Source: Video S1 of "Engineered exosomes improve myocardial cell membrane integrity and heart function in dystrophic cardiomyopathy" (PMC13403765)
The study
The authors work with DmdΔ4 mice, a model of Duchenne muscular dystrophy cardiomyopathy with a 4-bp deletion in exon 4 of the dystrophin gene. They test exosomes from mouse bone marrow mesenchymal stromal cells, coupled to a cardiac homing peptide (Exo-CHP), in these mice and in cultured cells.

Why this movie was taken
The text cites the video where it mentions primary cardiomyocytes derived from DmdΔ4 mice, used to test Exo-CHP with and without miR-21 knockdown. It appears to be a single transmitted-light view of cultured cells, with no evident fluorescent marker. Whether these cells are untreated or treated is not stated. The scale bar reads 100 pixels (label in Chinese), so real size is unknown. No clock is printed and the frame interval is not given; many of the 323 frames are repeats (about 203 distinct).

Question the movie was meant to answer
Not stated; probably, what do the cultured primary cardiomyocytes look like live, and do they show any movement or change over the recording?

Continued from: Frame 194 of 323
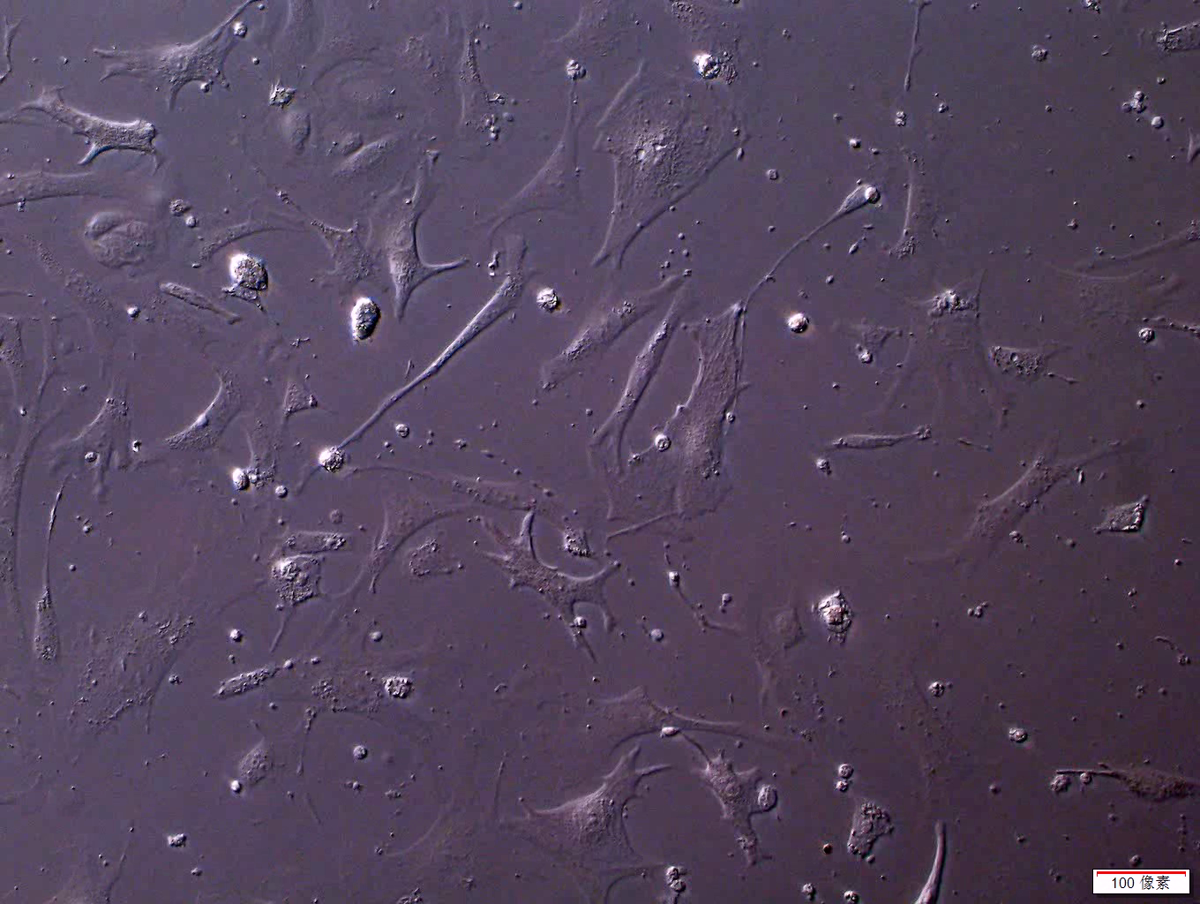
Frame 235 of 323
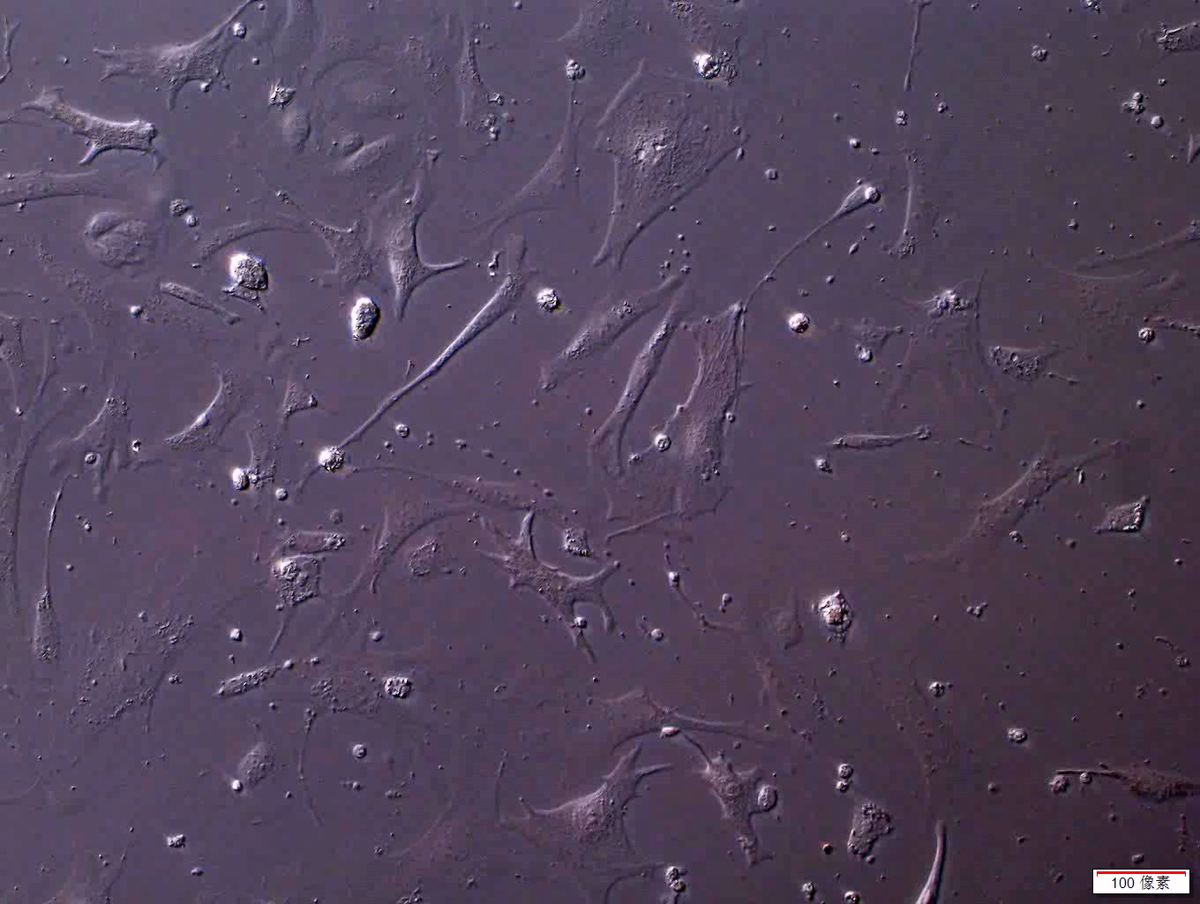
The blunt-ended granular cell beats again and more often, at frames 195, 203, 206, 215, 218, 227 and 233. Its blunt end visibly draws in and re-extends, while its thin side arms keep their tips, so the shortening body pulls against fixed anchors. The star-shaped cell beside the oval refractile cell beats at 205, 216 and 228, still on its own schedule. The broad cell with the skirt shows one brief outward shift of its bowed margin at 233, relaxing by 235; this may be a rare twitch, which would make it more myocyte-like than its flat shape suggests.

The non-beating star-shaped cell with the bright granular cluster proves larger than the cluster suggests. Its thin skirt and long, faint edges run well below the cluster, disappear as compression worsens, then return along the same course, so the lamella did not retract and regrow. Such a wide, flat sheet probably depends on extensive actin and adhesion. Without a twitch it fits a fibroblast readily, though a quiescent or dedifferentiated cardiomyocyte remains possible.

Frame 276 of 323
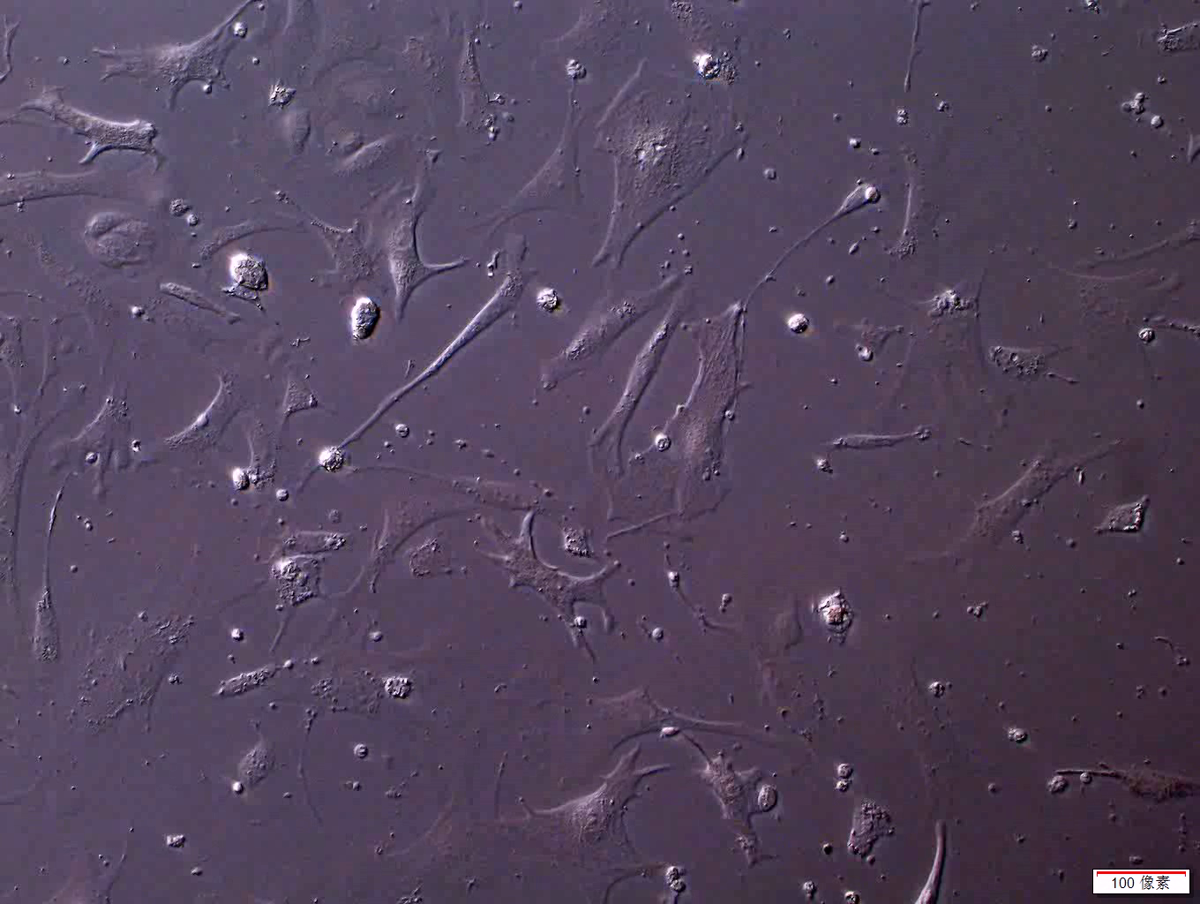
Beating continues in the same few cells: the blunt-ended granular cell shortens at frames 240–242, 248, 252, 258, 264 and 275, and the star-shaped cell beside the oval refractile cell at 237, 254 and 270. The faster central star-shaped cell and curved spindle go on without a break. Excitation and relaxation therefore repeat many times without any of them visibly rounding up or letting go, so their adhesions withstand this cyclic pull.

The non-beating star-shaped cell's thin skirt and the broad, faint cell near the right edge only dim and partly return in place with compression, so neither lamella retracted. The compact cell beside the star-shaped one holds small round inclusions, probably vacuoles or lipid droplets, that neither swell nor merge, so it shows no progressive vacuolation or lysis.

Small free bodies drift by a few pixels while attached cells keep their places, probably carried by the medium and thermal jostling. No cell visibly crawls, but fibroblasts in other cultures crawl over tens of minutes to hours, so this cannot identify the still cells.

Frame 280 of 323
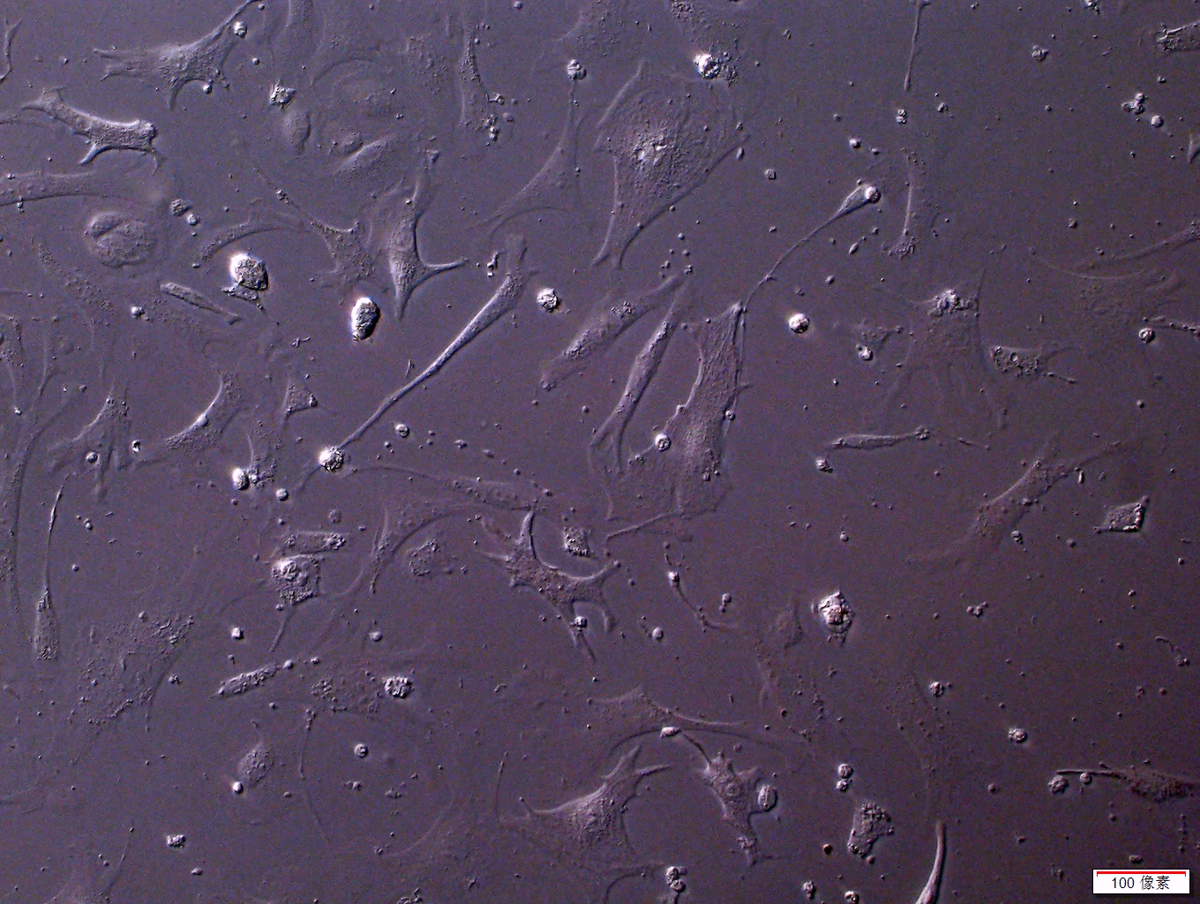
The central star-shaped cell is beating in these consecutive frames: it starts contracted, relaxes by frame 277 and shortens again at 279–280. The curved spindle at the field edge also moves, peaking near 278, while the blunt-ended granular cell rests. Granules and thin margins elsewhere sharpen only because image detail returns.

This cell cups a small granular cell and shows how contraction loads its shape. It is held at its arm tips, and its free edges bow inward between them as smooth, thickened rims. In other adherent cells, such arcs form where contractile actin pulls along an edge between adhesions. On each twitch here the rim shifts by up to about a pixel toward the cupped cell, slightly flattening the arc, then falls back. Rising tension along the edge would straighten it in this way, though thickening of the cell body could push it out too. The cupped cell itself does not move, so it probably is not mechanically joined to the rim. Dystrophin would normally spread such strain across the membrane, but nothing here tests its loss.

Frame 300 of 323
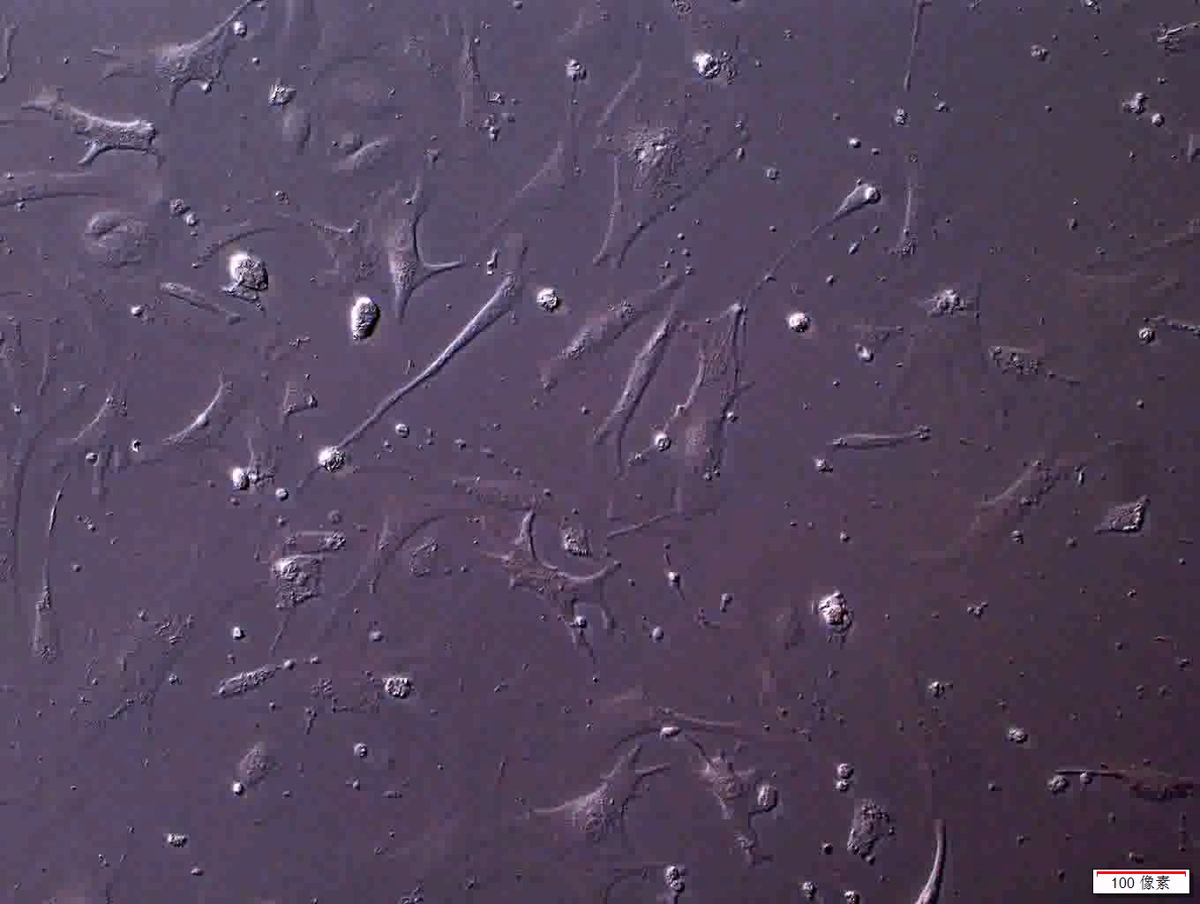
Three rhythms run side by side: the star-shaped cell beside the oval refractile cell shortens at frames 283 and 293, the blunt-ended granular cell at 288 and 295, and the central star-shaped cell at about 280–282, 285, 288 and 294. The central cell's bowed rim moves toward the small granular cell it cups with each twitch and falls back between them. A small round body beside its lower arm is tugged in time with the beats, so it is probably stuck to that cell, whereas the cupped cell stays still.

The broad neighbour does not beat here. Its granular basal skirt fades sharply at the end of the interval, yet the straight, thickened edge bordering it near the cupped cell stays at the same place and angle. A retracting lamella would draw that edge toward the cell body, often ruffling or leaving thin fibres behind, so the fading is compression and the skirt is probably still spread. The ridge may be a bundle of actin held between adhesions, or a fold or overlapping process.

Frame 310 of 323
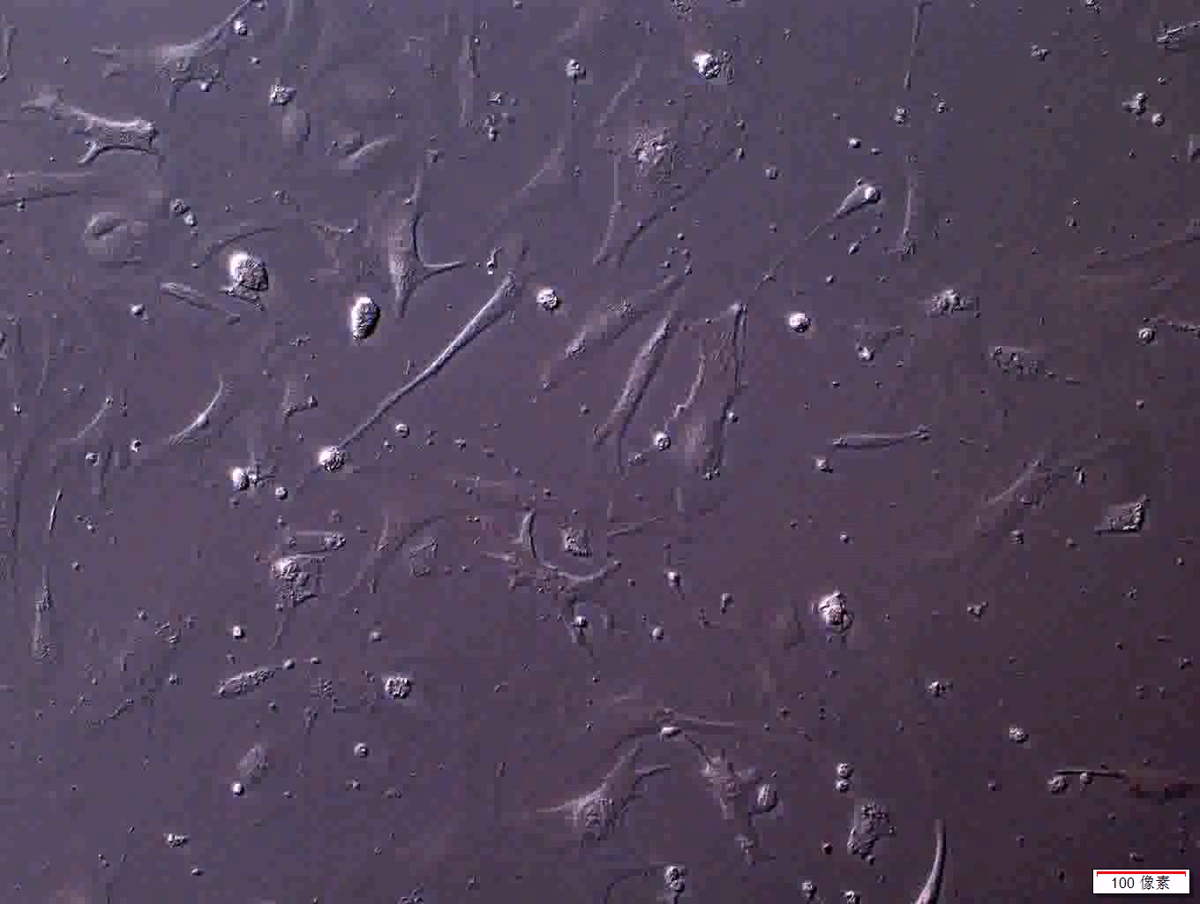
Beating is sparse but present: the star-shaped cell beside the oval refractile cell shortens at frame 303, the blunt-ended granular cell at 306–307, and the central star-shaped cell near 306 and 309–310. Other cells rest, including the teardrop-shaped cell, whose thread keeps its course to the broad neighbour.

The broad neighbour's edge facing the slender cell adds a check on protrusion. It is scalloped, with small knobs close to the round refractile body. In actively spreading cells, actin polymerisation pushes such margins into ruffles that form and sweep back within seconds to minutes. Here the main scallops keep their places, so no active ruffling is visible; they may be membrane folds or adhesion points joined by short concave arcs. The last frame loses granules and the small side spur on the opposite edge, but detail fades across the field with compression, so this is not retraction.

A short recording or low actin turnover could both explain the calm margin. The contrast is with the beating cells, whose quick, reversible shortening needs sarcomeres and not edge growth.

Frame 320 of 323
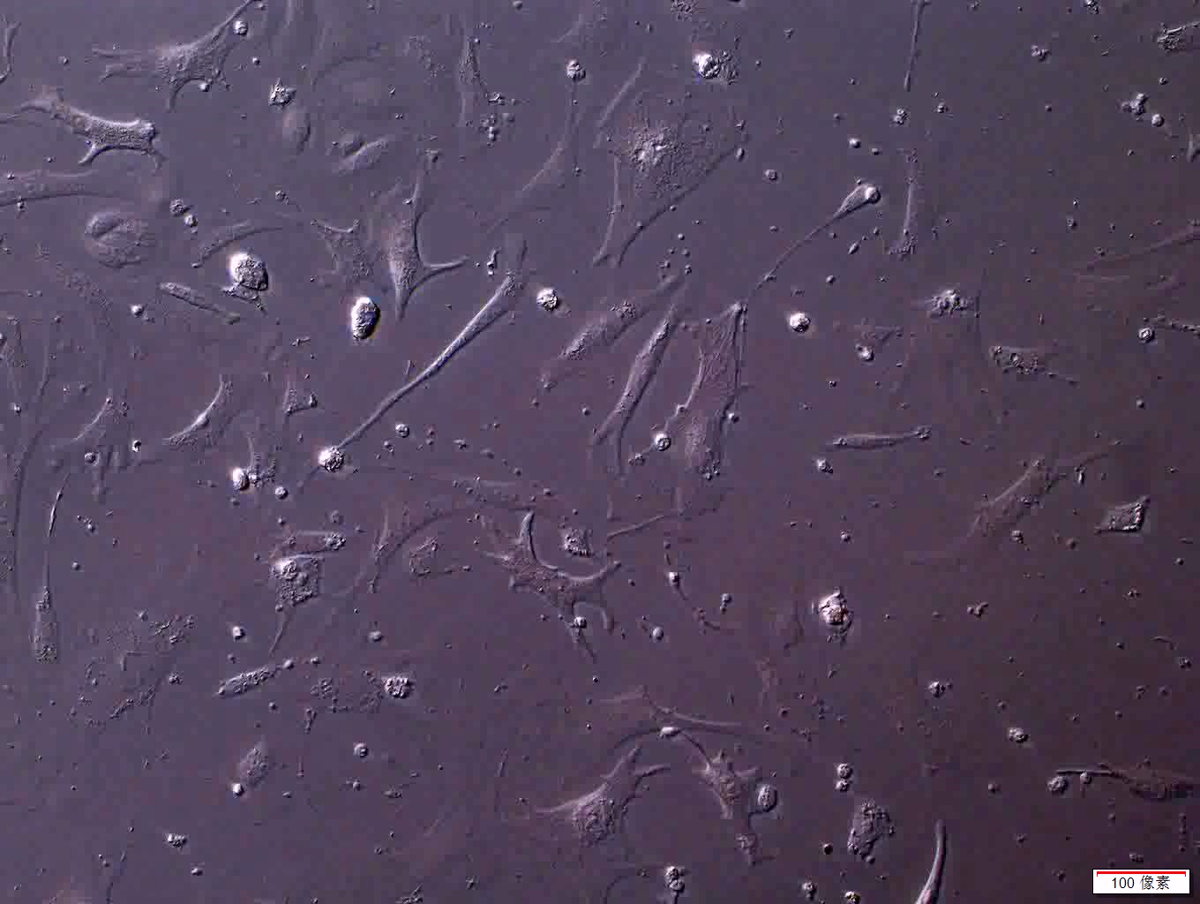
The star-shaped cell beside the oval refractile cell beats twice, at frames 315–316 and again at 320, closer together than most of its earlier pairs, and the blunt-ended granular cell beats at 313. The central star-shaped cell moves at about 310–312 and 315, but compression is heavy afterwards and could hide its smaller twitches. The broad neighbour does not beat; it regains some granules, lengthwise streaks and its small side spur in place as image detail returns, so its skirt stayed spread.

The central star-shaped cell shows a thin, granular body joining its arms, with a second, smaller inward-bowed edge below, beside a round refractile body. Its pull is therefore probably shared among several anchor points facing different ways. In migrating fibroblasts, one broad leading edge usually opposes a trailing tail; this cell shows no such polarity, and its opposing forces may largely cancel. That would let a beating cell cycle its tension without travelling.

Across the sampled frames, cells that beat are cells that stay anchored, so contraction and stable adhesion coexist here. Any effect of dystrophin loss or treatment remains untested.

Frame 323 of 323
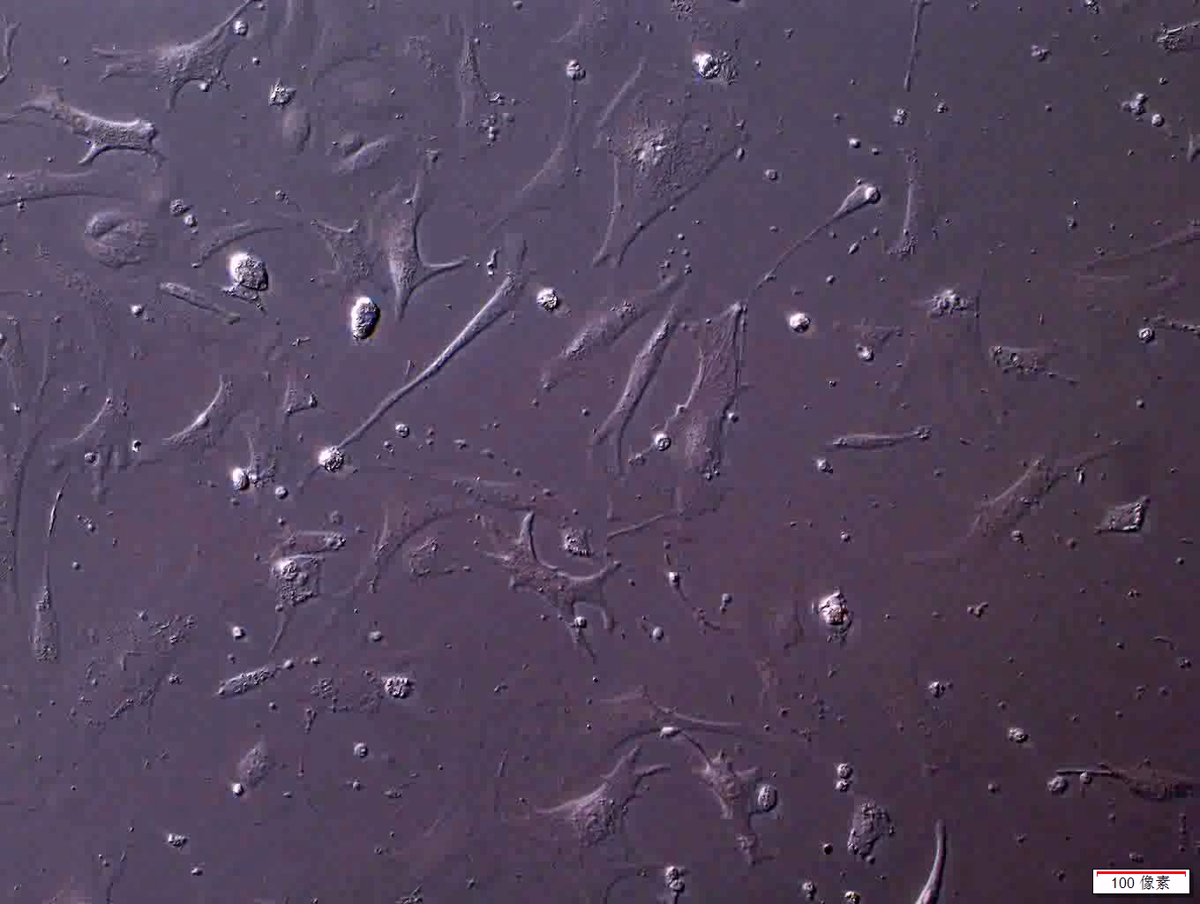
The last frames catch the star-shaped cell beside the oval refractile cell finishing a beat: it is shortened at frame 320 and back at rest by 323. The central star-shaped cell is beginning another twitch at 323, so spontaneous beating is still running when the recording ends. The blunt-ended granular cell rests between beats.

One dystrophin-related failure can be checked directly. In dystrophin-deficient heart muscle, membrane instability leads to calcium overload (PMC7074327), and an overloaded cardiomyocyte can hypercontract, collapsing irreversibly into a short, rounded body. No spread cell makes that change here; every twitch followed to its end reversed, so in these cells calcium removal and relaxation still work beat by beat. The rounded refractile cells were already present at the start, so they could be the end point of such injury, isolation damage or simple failure to spread.

The movie therefore documents a few independently beating, firmly attached cells among many still ones, without visible progressive injury. Troponin staining and calcium imaging, alongside wild-type and treated cells, would be needed to identify the still cells and test dystrophin loss or Exo-CHP.

